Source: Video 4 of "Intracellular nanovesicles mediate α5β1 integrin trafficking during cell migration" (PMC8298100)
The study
The authors work on TPD54, a member of the tumor protein D52-like family found on very small intracellular transport vesicles. They deplete or overexpress these proteins in cultured human cells and track how the cells migrate.

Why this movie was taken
It is part of the 2D migration experiments. RPE1 cells (a noncancerous human line) were plated at low density on fibronectin-coated dishes and filmed the next day at 37°C by widefield phase contrast with a 20× air objective. There is no fluorescent marker; grey levels are phase contrast only. Two panels side by side: left, cells treated with control siRNA (siControl); right, cells treated with siRNA against TPD54 (siTPD54). Each panel is an excerpt of a larger recording. The printed clock (hours:minutes) runs from 00:00 to 12:00; 73 frames fit one frame every 10 min. Scale bar, lower right, 100 µm.

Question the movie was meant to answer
Does depleting TPD54 affect the shape and the migration of RPE1 cells on fibronectin, and if so, how?

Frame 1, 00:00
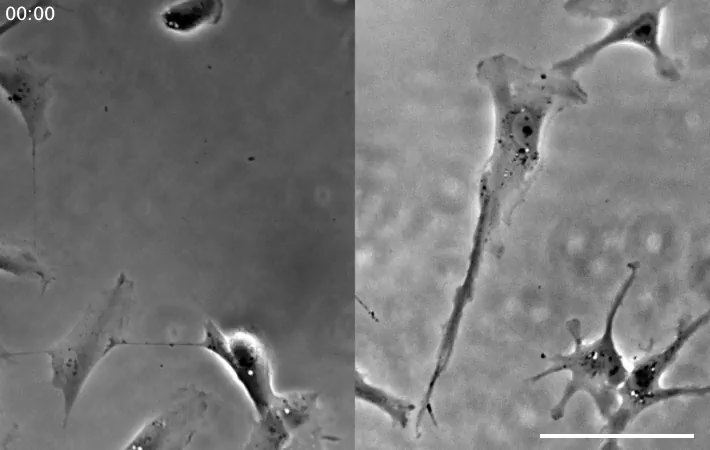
RPE1 cells crawl on fibronectin by coupling protrusion at the front to release at the rear. Actin polymerization pushes out a flat lamellipodium, integrins grip the matrix, and myosin contraction helps pull the body forward while rear adhesions let go. Integrins must also be internalized and returned to the surface. Other work places TPD54 on small vesicles that serve such trafficking, so its depletion could alter adhesion turnover, front-rear polarity or tail retraction. The movie tests whether shape and migration change, though phase contrast shows neither vesicles nor integrins.

At this point, both populations are attached and mostly polarized or branched. Control cells have compact or triangular bodies, and some trail threads roughly 55–65 µm long, so tails are not unique to depletion. One thick, bright-edged control cell is less spread, perhaps contracting or nearing division. The central TPD54-depleted cell has a broad lamella ahead of its nucleus and a tail about 160 µm long, still thick with cytoplasm and carrying small side ruffles, which suggests that its rear has not retracted with its body. Two depleted neighbours extend several arms, some with small spread tips, as if protrusions compete without one dominating. These few cells suggest a shape difference; speed and persistence cannot be judged yet.

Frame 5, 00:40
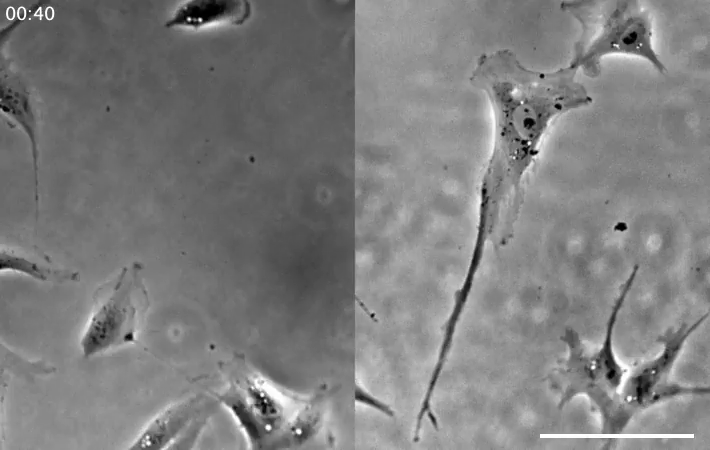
The central control cell is bringing its rear in faster than its front advances. Its left-hand thread is gone by 00:10, and its trailing corner then draws in by roughly 45 µm over 40 min, while its forward tip barely advances and thin lamellae fan out beside it. Adhesion release plus myosin contraction probably drives this, since the body becomes compact as the rear comes in. The thread to its neighbour slackens and fades to a faint strand. That thick neighbour flattens and spreads without rounding up, so my suggestion that it was nearing division loses support.

The central TPD54-depleted cell stays anchored: its nucleus, front and tail tip hardly move, and the tail remains about 160 µm long. Yet it is not inactive, because a side lamella grows backward along the tail base, as if protrusion is poorly confined to the front. Its branched neighbour merges short arms into a ruffled lamella but keeps its long one, so arm withdrawal is not abolished.

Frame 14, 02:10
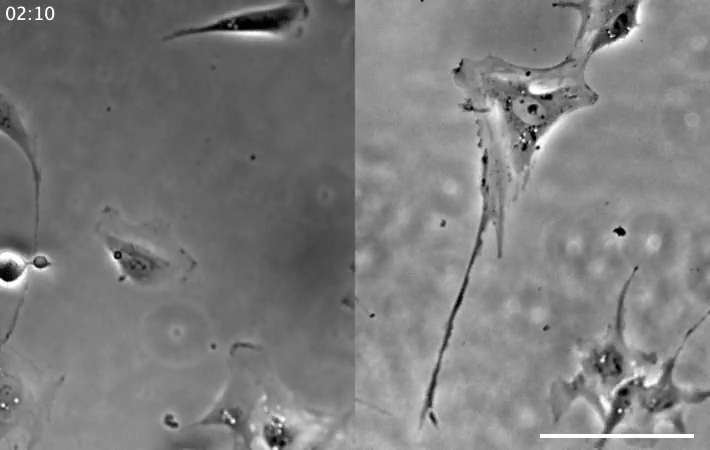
The central control cell completes a full extend-and-release cycle. Its front lamellipodium fans out while its rear stays attached, stretching the cell to about 100 µm by 01:40. By 02:00 the tail has come in by roughly 70 µm and the cell is compact behind a broad lamella. Rear adhesions probably gave way under built-up tension. Its nucleus moves nearly 50 µm over the interval. The control cell at the upper edge is still in the stretching phase: its front advances about 40 µm while its rear holds, so controls also make tails. Another control cell withdraws its arm and rounds up by 02:00, probably entering mitosis, though detachment is possible.

The central TPD54-depleted cell's nucleus moves only about 10 µm. Its tail thins, yet the forked tip stays nearly fixed. The backward side lamella narrows to a spike, so that protrusion was not maintained. The difference here lies in tail persistence rather than tail formation, consistent with impaired rear release or weak forward pull.

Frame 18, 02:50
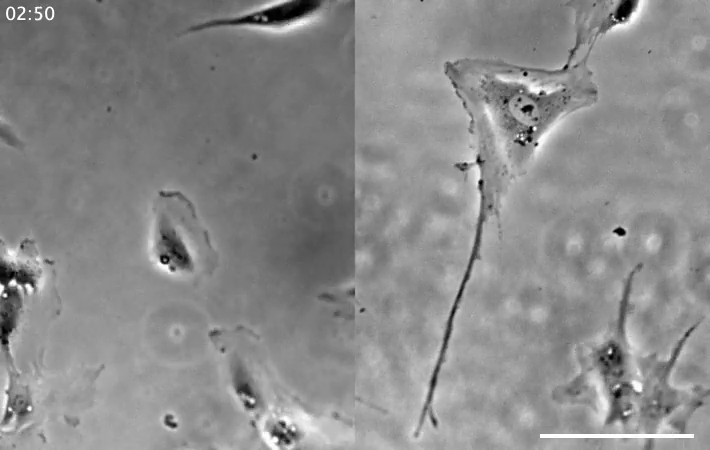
The central control cell is changing direction by letting one side win. Two lamellipodia push out at right angles while the old left edge collapses into a pointed tail by 02:20. Between 02:30 and 02:40 that tail snaps in by roughly 35 µm, fast enough to suggest abrupt adhesion failure under myosin tension, and the lamellae then merge into one new front. Its lower neighbour likewise withdraws a side arm and lengthens behind a single front. The rounded control cell, still a single sphere at 02:20, becomes two round bodies side by side at 02:30, which then respread together. This is probably cytokinesis, making the earlier rounding mitotic, although the panel edge cuts off one of the pair.

The central TPD54-depleted cell moves its nucleus only about 5 µm. Its tail tip holds, while its lamella settles into a triangle with concave edges, as if tension is balanced between anchored corners. Its backward spike shrinks and a lower neighbour shortens an arm, so retraction is possible; the long tail specifically fails to release.

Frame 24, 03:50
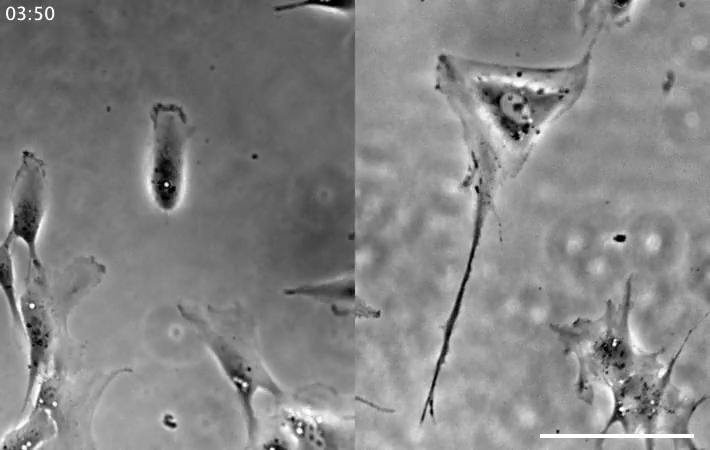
The central control cell now consolidates one front and migrates persistently. Its side lamella shrinks after 03:10, the body narrows into a column, and front and rear advance by roughly 55 and 40 µm in an hour without a long tail. Rear adhesions probably turn over continuously here, rather than in the earlier stretch-and-snap cycles. The upper-edge control cell still works in bursts: its tail tip holds until about 03:30, then comes in by roughly 50 µm in 20 min. A left-hand control cell pulls away from its neighbours behind a narrow front, drawing out rear threads. Control behaviour varies, though: the lower cell reshapes its front while its body moves little.

The central TPD54-depleted cell's nucleus shifts only about 6 µm, and its tail remains near 160 µm. Its blunt corner tapers into a taut contact with the upper neighbour, so cell-cell pulling may add to the anchorage, and the immobility cannot be assigned to the tail alone.

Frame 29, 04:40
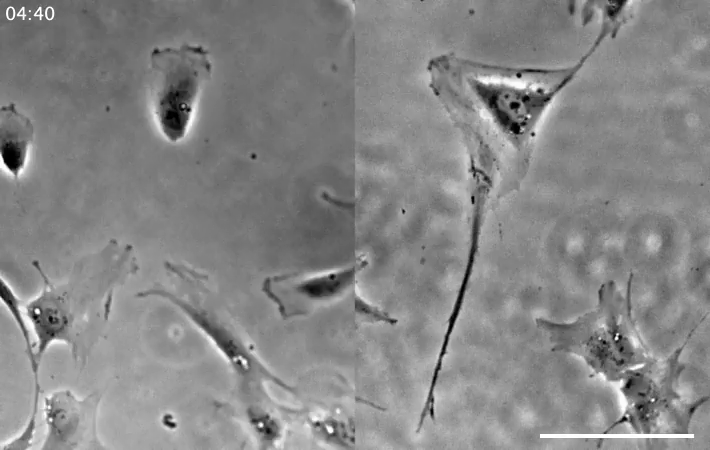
The central control cell migrates steadily, supporting continuous rear release: its front advances about 35–40 µm and its rear about 45 µm in 50 min, with no stall or snap. Its lamellipodium broadens as the body shortens, so protrusion stays confined to the front. The left-hand control cell finishes separating: it loses one rear thread by 04:20 and the other by 04:30, then its rear pulls in and the body becomes compact. A knobbed stub remains on the neighbour, so that link may have broken or let go at the migrating cell's side. The lower control cell instead splits its front.

The central TPD54-depleted cell stays put, with its nucleus, forked tail tip and 160 µm tail essentially unchanged. Its corner toward the upper neighbour narrows into a taut strand, consistent with tension between two anchors. A lower depleted cell withdraws a short arm while extending others, so contractility is not globally lost; weak net polarity or selectively stable adhesions remain plausible.

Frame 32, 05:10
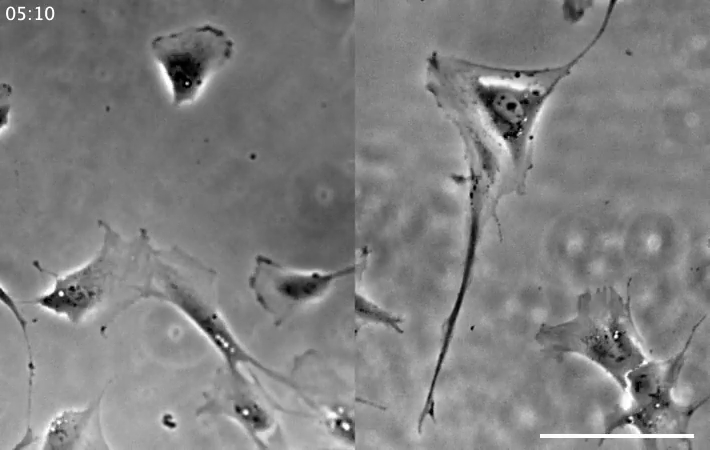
The central control cell keeps migrating with its rear outpacing its front. The rear comes in by about 25 µm while the broadening lamellipodium gains only 10–12 µm, so the body shortens and rear release does not seem limiting. The control cell bearing the knobbed stub also polarizes: its lamella meets its lower neighbour's by about 05:00, while its lower flank withdraws and its nucleus moves roughly 20 µm toward the contact. The overlapping lamellae could be forming adhesions; contact-induced repulsion, known in other migrating cells, is not visible yet.

The central TPD54-depleted cell's nucleus and tail tip again hold. Its strand thins and lengthens as the upper neighbour's body leaves the field, yet the body is not dragged along, so its anchorage resists whatever pull that contact transmits. A small spike appears at the tail base by 05:00, and the lower depleted cell fills the gap between short arms with a ribbed lamella. Protrusion therefore continues without displacement, which favours persistent anchorage or poor polarity over general loss of actin-driven protrusion.

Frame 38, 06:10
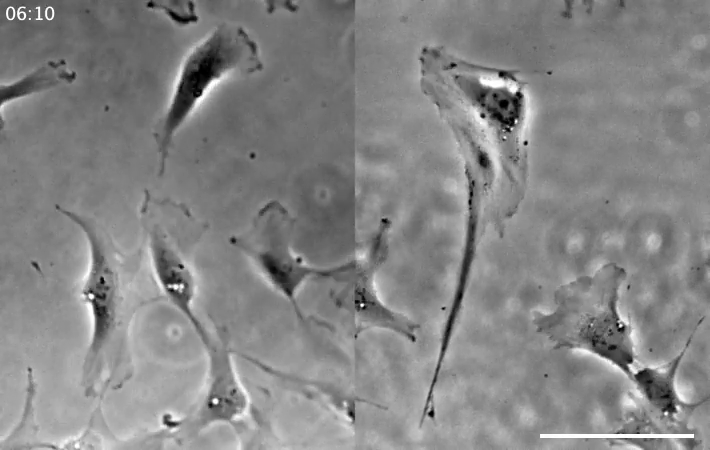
The central control cell interrupts its steady run by growing a new tail backward. From 05:30 its rear puts out a thin process that becomes forked and ruffled by 05:50 and reaches about 45 µm beyond the old rear, while its nucleus moves only about 10 µm. This tail therefore forms by rear protrusion, not failed release, so front-only protrusion was temporary.

The two touching control cells turn aside. The left one drops its rear anchor by 05:40 and elongates along the contact; its neighbour's front redirects into free space. This fits contact inhibition of locomotion, although thin lamellae still link them.

The central TPD54-depleted cell loses its strand to the upper neighbour between 05:40 and 05:50, and that corner recoils, leaving a short spike. Its nucleus still shifts only about 5 µm and its 160 µm tail holds, so cell-cell pulling does not explain the immobility. Its backward side lamella widens, again showing protrusion without displacement and pointing to persistent tail anchorage or poor polarity.

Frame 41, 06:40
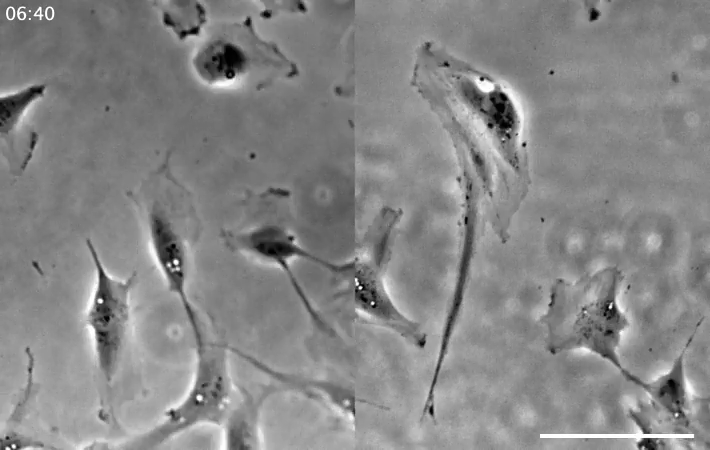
The central control cell discards its new backward tail almost as soon as the tail meets a neighbour. The tip reaches the lower cell's lamellipodium at 06:20; by 06:30 the rear has snapped in by roughly 55 µm, leaving a thick, compact body while the lamella stays spread on the forward side. Contact may have triggered contraction, but adhesion failure under existing tension could do the same. The rear process was therefore anchored only briefly. The two lower controls complete their separation: the left one retracts its upper tail by about 30 µm and the lamellae linking them disappear, strengthening the case for contact inhibition. Its neighbour advances into free space.

The central TPD54-depleted cell does retract locally: its corner spike is gone and the adjoining edge rounds up. Yet its nucleus shifts only about 5 µm, and its tail tip and roughly 160 µm tail hold, again placing the persistent anchorage at the tail. Two lower depleted cells draw apart, but a thin strand still joins them.

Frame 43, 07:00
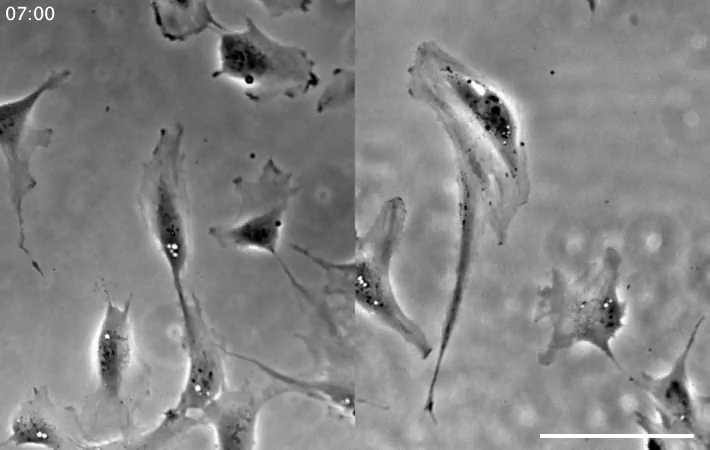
Control cells pair fast rear release with front advance. The lower-left cell withdraws its upper tail by about 35–40 µm by 06:50, leaving fine retraction fibres, and its body moves about 20 µm away behind a widening lamella. The right-hand cell's lamellipodium gains about 20 µm while its sideways link lets go by 07:00, leaving a strand on the far side; traction from the new front may have helped part it. The central control cell respreads after its snap, its front and rear both advancing by about 13 µm, so that contraction was transient. Controls also branch: the left-edge cell sends out a process by roughly 65 µm in 20 min.

The central TPD54-depleted cell's nucleus shifts only about 3 µm, with its tail unchanged. The right-hand depleted cell notches its lamella into separate arms and its link to the neighbour thins to a faint thread, but its body stays in place. Release of a thin link is therefore possible after depletion, but brings little displacement here.

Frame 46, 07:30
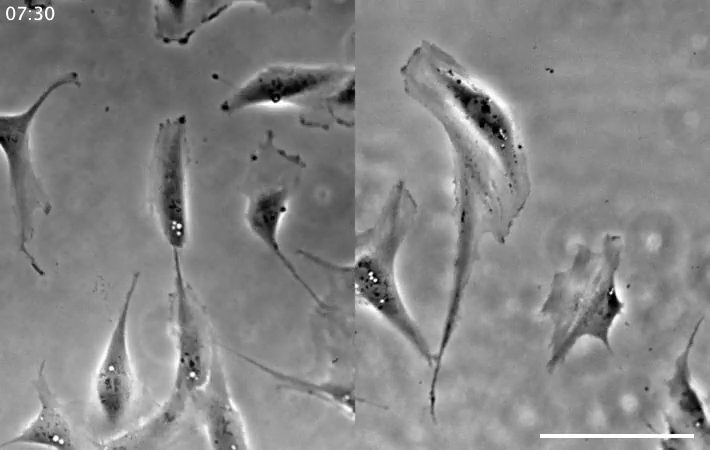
Control cells convert local release into displacement. In the middle-right cell, a side arm holds until 07:20, then comes in by roughly 25 µm by 07:30; its nucleus moves about 15 µm toward a lamellipodium that gains a similar distance, although its long rear tail remains anchored. The upper cell's body narrows and shifts about 25 µm toward a neighbour, leaving its old rear tip tethered by a fine retraction fibre, so that adhesion outlasts the body's departure. The lower-left cell advances about 20 µm while growing a new tail: part of the length is left behind as the body departs, but the tip also pushes backward by about 13 µm. Tail formation is therefore normal in controls, and it includes rear protrusion.

The central TPD54-depleted cell's nucleus moves only about 5–7 µm and its tail holds. A neighbour's arm reaches that tail by 07:20, yet no retraction follows within 10 min, unlike the control tail that snapped soon after contact; the tail's forked tip does begin to thin into a single strand. With one case each and different contact sites, the contrast is only suggestive. The right-hand depleted cell loses its thin link and its corner retracts, but its body stays put, so tethering by that neighbour was not what held it.

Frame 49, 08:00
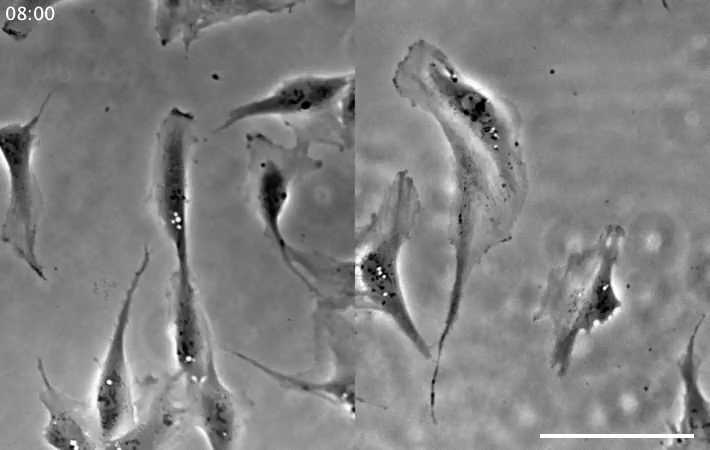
Control cells are now meeting one another more often, and contact does not always trigger release. The middle-right cell's nucleus advances about 15 µm, but a neighbour's process reaches its tail by 07:40 without making the tail snap, and its lamella joins another cell's by 08:00. Contact alone is therefore not a reliable retraction signal. The upper cell's body moves about 18 µm while its opposite tip stays anchored, drawing out a tail. The left-edge cell withdraws and thins its upper arm. The lower-left cell's tail tip pushes backward another 10–15 µm by 07:40, then holds.

The central TPD54-depleted cell reshapes without relocating: its backward spike broadens into a ruffled lamella along the tail base, yet its nucleus shifts only about 4–5 µm. Its tail is changing, however. Exactly where the neighbour's arm touches it, the tail narrows to a fine thread by 08:00, while a thin, beaded piece about 45 µm long beyond that point stays fixed to the fibronectin. Cytoplasm is probably draining toward the body while the end adhesion persists, so the rear is being thinned rather than released. The coincidence with the contact is suggestive, but the movie cannot show that contact caused it. The right-hand depleted cell loses a short spike but barely moves.

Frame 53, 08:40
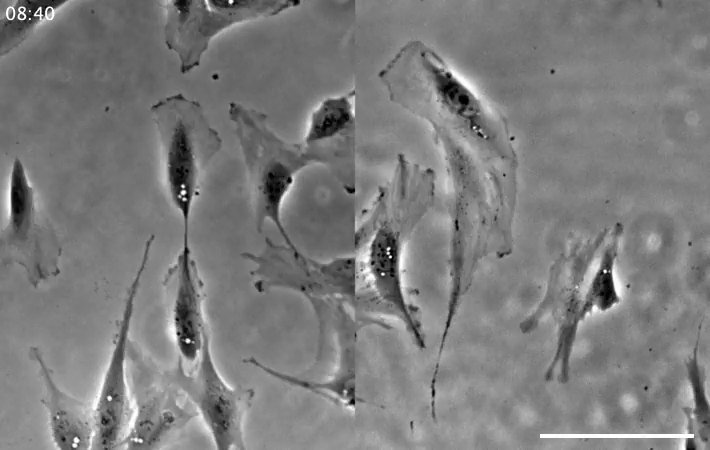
Control cells again turn rear release into movement. The upper-right cell's tail thins by 08:10, then comes in by roughly 45 µm before 08:20, leaving a compact body; this snap fits sudden adhesion failure under myosin tension. The left-edge cell withdraws its upper end by about 45 µm, moves its nucleus roughly 30 µm, and widens its opposite end into a lamellipodium, so that end is now the front. In the central pair, the upper cell's body advances about 18 µm behind a fanning lamellipodium, stretching its rear into a thread. The middle-right nucleus stays nearly still despite a new protrusion, so control behaviour remains mixed.

The central TPD54-depleted cell now moves its nucleus about 10–12 µm, with a similar gain at the front. Its thick tail ends short of the old contact, joined only by a barely visible thread to the beaded end piece that still holds to the matrix. The neighbour's arm withdraws slightly from the tail without dislodging that piece. The cell's advance after the tail thins would fit a weakened rear restraint, though this is one cell and the order alone does not prove it. The right-hand depleted cell instead extends separate arms with little net movement, consistent with competing protrusions.

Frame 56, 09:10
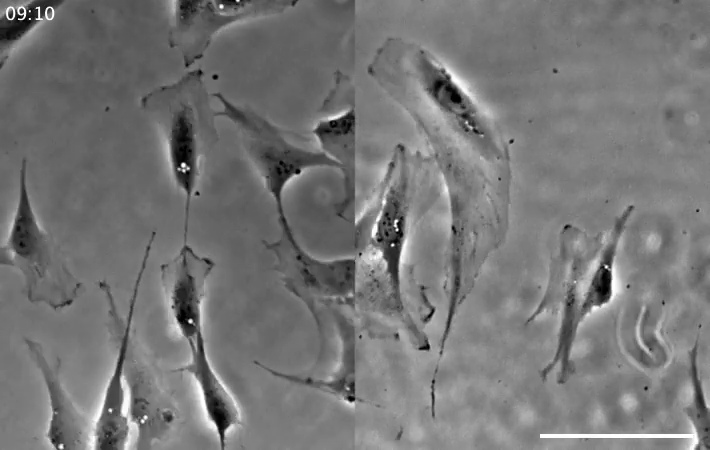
The control cells are extending their fronts while stretching the rears behind them. In the central pair, the upper cell's front gains about 15 µm and nearly reaches the cell above, while its rear thread holds. Its lower partner shifts about 10–15 µm the same way and opens side lamellae around that thread's end. The left-edge cell advances its new front by about 20 µm and its nucleus by 15–20 µm while its old end stays fixed, becoming a tail. A different cell, whose lamella underlies the middle-right cell's tail, withdraws a lobe of that lamella by about 25 µm after 09:00, a front collapse rather than a tail release.

The central TPD54-depleted cell keeps creeping, with front and nucleus gaining about 5–7 µm. The corner of its side lamella retracts by 09:00, yet the beaded end of its tail stays fixed on its thread, so contraction works locally while that adhesion persists. Its left neighbour's body moves about 15 µm while its rear arm stays attached and its end spreads, so depletion does not immobilize every cell. The right-hand cell extends one arm by about 15 µm without moving its body.

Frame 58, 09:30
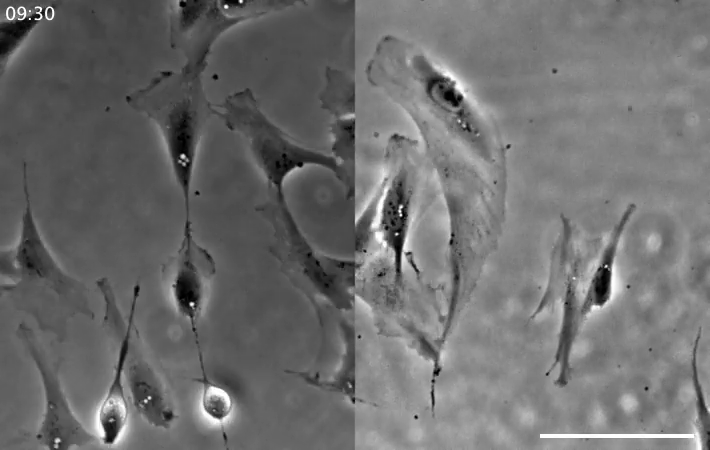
Two control cells are dismantling their spread shape. The cell below the central pair draws in both ends and becomes a phase-bright sphere by 09:30, still held by thin retraction fibres. This fits mitotic rounding, in which adhesions are lost and cortical tension rises, but I see no chromosomes, so simple contraction remains possible. The lower-left cell pulls in its knobbed tail by about 35–40 µm in two steps while its body thickens and turns phase-bright, so this too is probably premitotic withdrawal rather than the rear release of a migrating cell. The upper central cell's front joins the cell above by 09:20, while its rear thread holds.

The central TPD54-depleted cell pauses its creep: its nucleus and the fixed end of its tail barely move, even though a spreading neighbouring lamella meets its tail by 09:20. Its left neighbour advances about 10–12 µm and its thick rear arm shortens to a stub, so rear withdrawal is possible after depletion. The thin lamella now below that stub may belong to another cell, so I cannot say whether the arm had been truly anchored.

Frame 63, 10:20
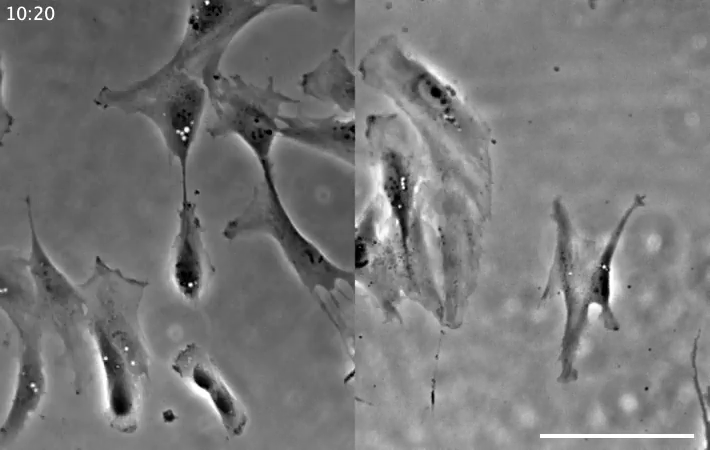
Two control cells complete mitosis. The sphere below the central pair divides by 09:50, confirming mitotic rounding, and its daughters elongate and spread lamellae at opposite ends by 10:10. The lower-left cell rounds fully by 09:40, divides by 10:00 and respreads. The lower central cell loses its thread toward the first dividing cell and draws that end in by 10:20. The middle-right nucleus advances roughly 20 µm, stretching that cell's tail into a long stalk.

The central TPD54-depleted cell gives up its anchored tail end without detaching the anchor. Between 09:40 and 10:00 the body of the tail withdraws by roughly 20 µm, leaving a retraction fibre that still runs to the beaded piece fixed on the fibronectin; the neighbour's strand at that anchor lets go by 10:10. Meanwhile its front and nucleus shift about 5–10 µm. Here the rear is freed by thinning and abandoning its end rather than by releasing the adhesion, although neighbour contact may have helped. The tail stays about 150 µm long and becomes blunt, so this is partial withdrawal, not a full snap. The right-hand cell pushes out another short foot without moving its body.

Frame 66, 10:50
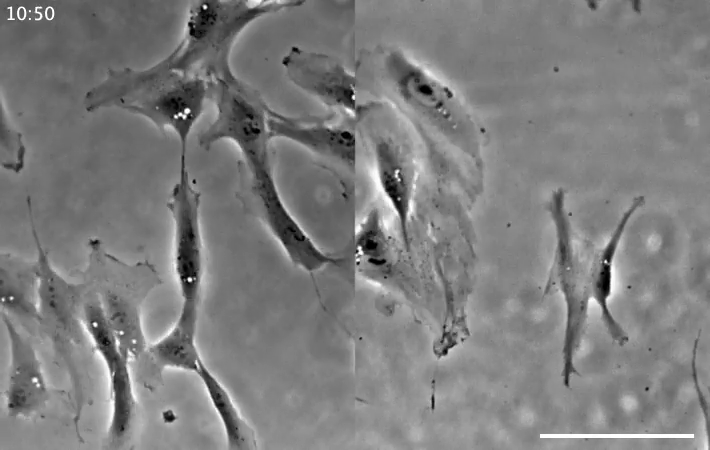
Control cells keep pairing rear release with displacement. The cell at the far end of the middle-right cell's stalk withdraws its ribbed trailing edge and, by 10:40, its side arm, leaving a retraction fibre. Its nucleus moves about 20 µm along the stalk toward the middle-right cell, whose own nucleus stays nearly still. After division below the central pair, one daughter spreads upward and meets the lower central cell, itself lengthening toward it, by 10:40; the sister elongates away. A thin link still joins the sisters, perhaps an intercellular bridge, though no midbody can be identified.

At the central TPD54-depleted cell's blunt tail, an edge advances again from 10:30 along the retraction fibre by about 15–20 µm, with a dark ruffled tip by 10:50, while its nucleus shifts only about 5 µm forward. The tail might be protruding anew, but a neighbour's lamella has spread up to the same tip, so either cell could own this edge and it is not evidence that the tail regrows. The right-hand cell lengthens its new foot by roughly 12 µm without moving its nucleus, again showing protrusion without translocation.

